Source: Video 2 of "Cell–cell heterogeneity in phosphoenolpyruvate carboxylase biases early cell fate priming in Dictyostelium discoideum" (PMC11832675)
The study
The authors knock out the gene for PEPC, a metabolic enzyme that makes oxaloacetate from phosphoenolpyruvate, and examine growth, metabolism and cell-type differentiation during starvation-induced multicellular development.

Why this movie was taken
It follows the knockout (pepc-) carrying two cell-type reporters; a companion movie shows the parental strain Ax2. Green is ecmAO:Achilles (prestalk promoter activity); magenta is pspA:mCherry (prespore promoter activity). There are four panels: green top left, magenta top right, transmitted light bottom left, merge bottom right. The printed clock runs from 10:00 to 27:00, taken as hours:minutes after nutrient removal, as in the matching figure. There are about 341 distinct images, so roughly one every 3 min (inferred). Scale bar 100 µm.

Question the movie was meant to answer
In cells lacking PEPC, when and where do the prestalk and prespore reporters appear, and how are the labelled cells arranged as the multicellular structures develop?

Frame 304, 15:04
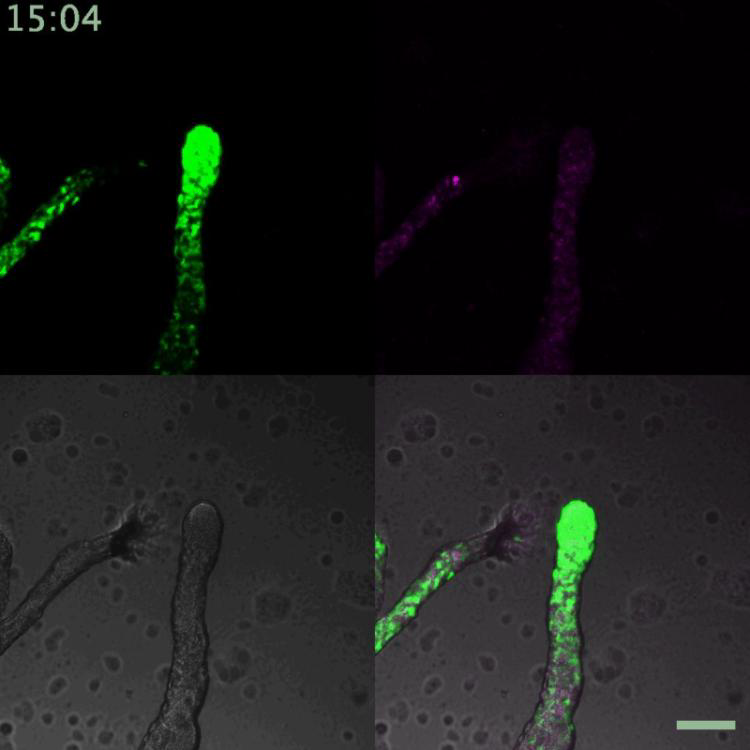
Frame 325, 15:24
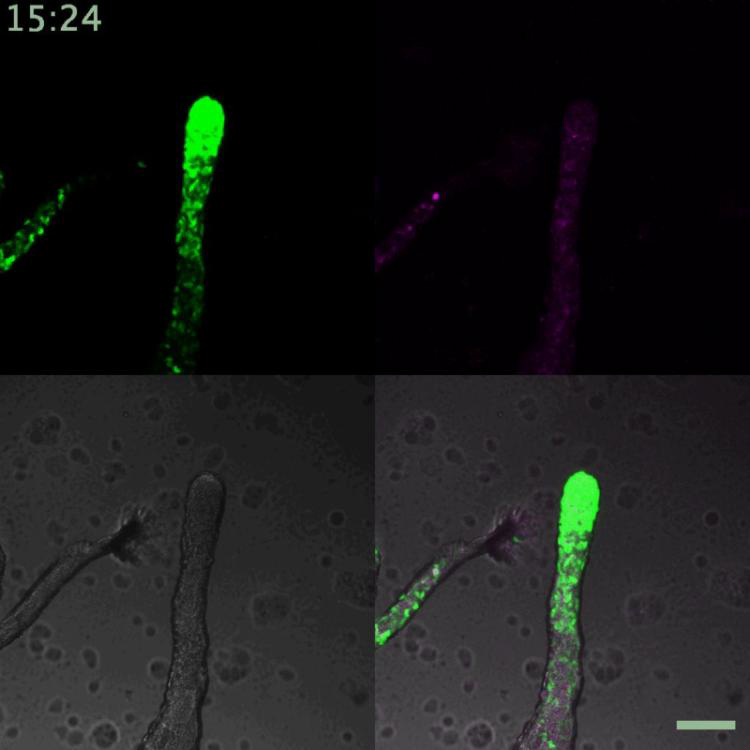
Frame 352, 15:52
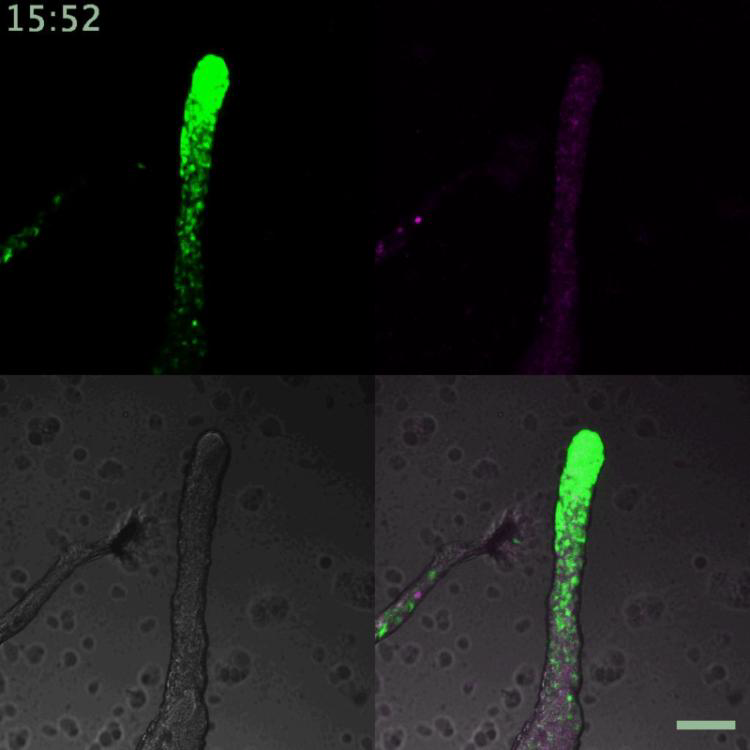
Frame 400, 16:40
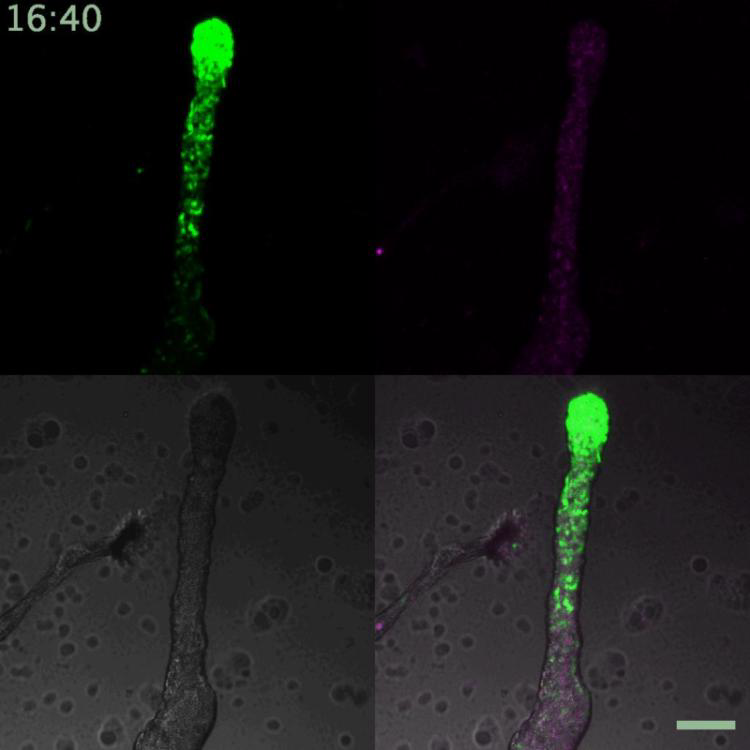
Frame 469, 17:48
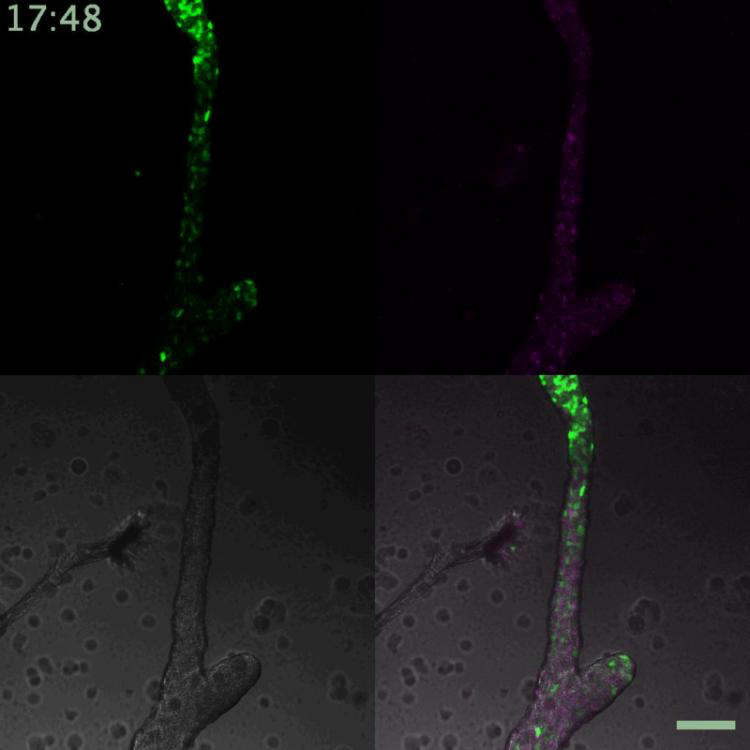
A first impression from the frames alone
A large population low for both reporters fills the place where prespore cells should be. Seen: from about 15:52 to 17:48 the rear of the second slug contains many cells with dim or no ecmAO signal, and pspA there is no higher than elsewhere. The knockout is therefore not simply all prestalk: the first slug is almost wholly ecmAO-positive at 12:52, while this one keeps a broad rear low for both markers. Inference: these may be uncommitted cells that sort and migrate as a body without completing either fate, which could also explain why the rear regulates so readily into new slugs.

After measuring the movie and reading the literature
Slug rear dark for both cell-type markers
In one slime-mould slug lacking the enzyme PEPC, the rear shows almost no prestalk marker and only start-of-movie levels of the prespore marker, and one new tip that grew from this dim tissue gained prestalk signal.

What could not be tested comes first: there is no z-stack, no tracked cell and no second knockout movie with these reporters. Whether the dim cells are 'uncommitted', and why, remains untested.

Normal Dictyostelium slugs have a prestalk front and a prespore rear. In this knockout slug (1 of 1 with its rear in view) the rear carries neither marker strongly. At 15:52 ecmAO falls from saturation at the tip to a mean of 10 at the base, where 93-100% of pixels are low for both. At 17:48 rear and stem are 94-98% double-low. Prespore signal is flat at 22-28, like tissue at 10:00 (23.8). The same measure finds a bright prespore rear in Ax2: 0.8-15% double-low in most slugs, 26-31% in edge-cut or trailing pieces. Defocus is unlikely. One result narrows the finding: the first slug's tail also becomes ecmAO-low by 14:12-14:44.

The paper already reports this. It describes graded prestalk cells, weak scattered pspA and more double-negative cells. Figure 5C plots about 0.35 against 0.18, p=0.053, and Figure 5B shows this very slug. Figure 5C also counts about 28% pspA-positive cells, so the dim rear probably contains weak prespore cells.

What the paper does not mention is the bud. From about 17:00 one new tip grows out of the dim zone. Its mean ecmAO rises from 16 to 62 and bright spots from 0 to 28, with no rise in pspA. If entering tissue had kept the green it had at the bud base, the bud would hold 51-78 thousand units at frame 557. It holds 246-259 thousand, 3.1-5.1 times more, and even its dimmest tenth brightens from 7 to 20. I infer that some cells switched ecmAO on in place. Against this, fast-sorting cells or movement in depth could beat the balance, tissue enters from below, and the stem's own loss could supply up to about 29% of the gain. A second bud at about 21:00 arose from already green tissue, so the case stands at 1 of 2 buds.

So the reader's image is right, and the claim that these cells complete neither fate is too strong: at least the tissue that budded gained a prestalk marker. The nearest other work, autophagy mutants that lose prespore induction and leave late-expressing basal masses, makes the idea less surprising. What is left as new is modest: position at the rear and later prestalk signal in one bud. Photoconverting rear cells before budding would decide between switching and sorting.

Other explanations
1. Weak prespore cells below this display (35% for a substantial share; compatible with the best explanation). For: Figure 5C about 28% pspA+; anti-PSV about 22%. Against: rear magenta does not exceed the tip or the 10:00 tissue.
2. Out-of-focus or deep tissue (10%). For: no z-stack. Against: sharp transmitted texture, resolved dim cells; magenta does not fall with green.
3. Bleaching or gain drift (under 5%). Against: bud brightens while the stem dims in the same frames.
4. Reporter loss in some cells (10-15%). For: Ax2 has about 18% double-negative cells. Against: a front-to-rear gradient and later gain of ecmAO are not what random loss predicts.
5. Bud green comes mainly from sorting of ecmAO cells (30%). For: known D. discoideum behaviour; tissue enters from below; the stem loses green; the second bud arose in green tissue. Against: 3.1-5.1-fold excess over the gate prediction and a rise in the dimmest tenth.

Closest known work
PMC11832675 (opened; source): reports and plots more double-negatives and the ecmAO gradient, and pictures this slug. Left over: explicit position at the rear and the one bud.
PMC6598861 (nearest other paper, opened in passages): atg7-/atg5-/atg9- nulls lose cAMP induction of prespore genes (pspA is among those assayed), develop late with multiple first fingers, and leave basal cell masses that express prestalk markers only very late. Same: prespore-defective tissue with late prestalk expression. Differs: autophagy genes, fixed lacZ, basal masses rather than a live slug rear.
PMC4406040 (opened in passages): reviews positional conversion of prespore to prestalk versus scattered differentiation and sorting. Differs: here posterior cells never showed raised pspA.
PMC3253789 (abstract only): DimB/DIF-1 repression of pspA; possible mechanism, untested.
PMC3488011 (abstract only): multiple tips under caffeine.

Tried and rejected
Stationary debris spot as gain standard: the automatic pick was a passing cell at the frame edge, unusable. Whole-frame low-low fraction in Ax2 gave 29-51%, which went against the contrast; it counts halo and tissue edges and used a looser magenta cut-off (60), so eroded cores were used. Optical flow is slow and noisy, cannot separate switching from sorting. Second bud as a repeat: rejected, it starts green. Cell-level magenta classification not attempted because of compression blocks. Six literature searches gave no closer paper.

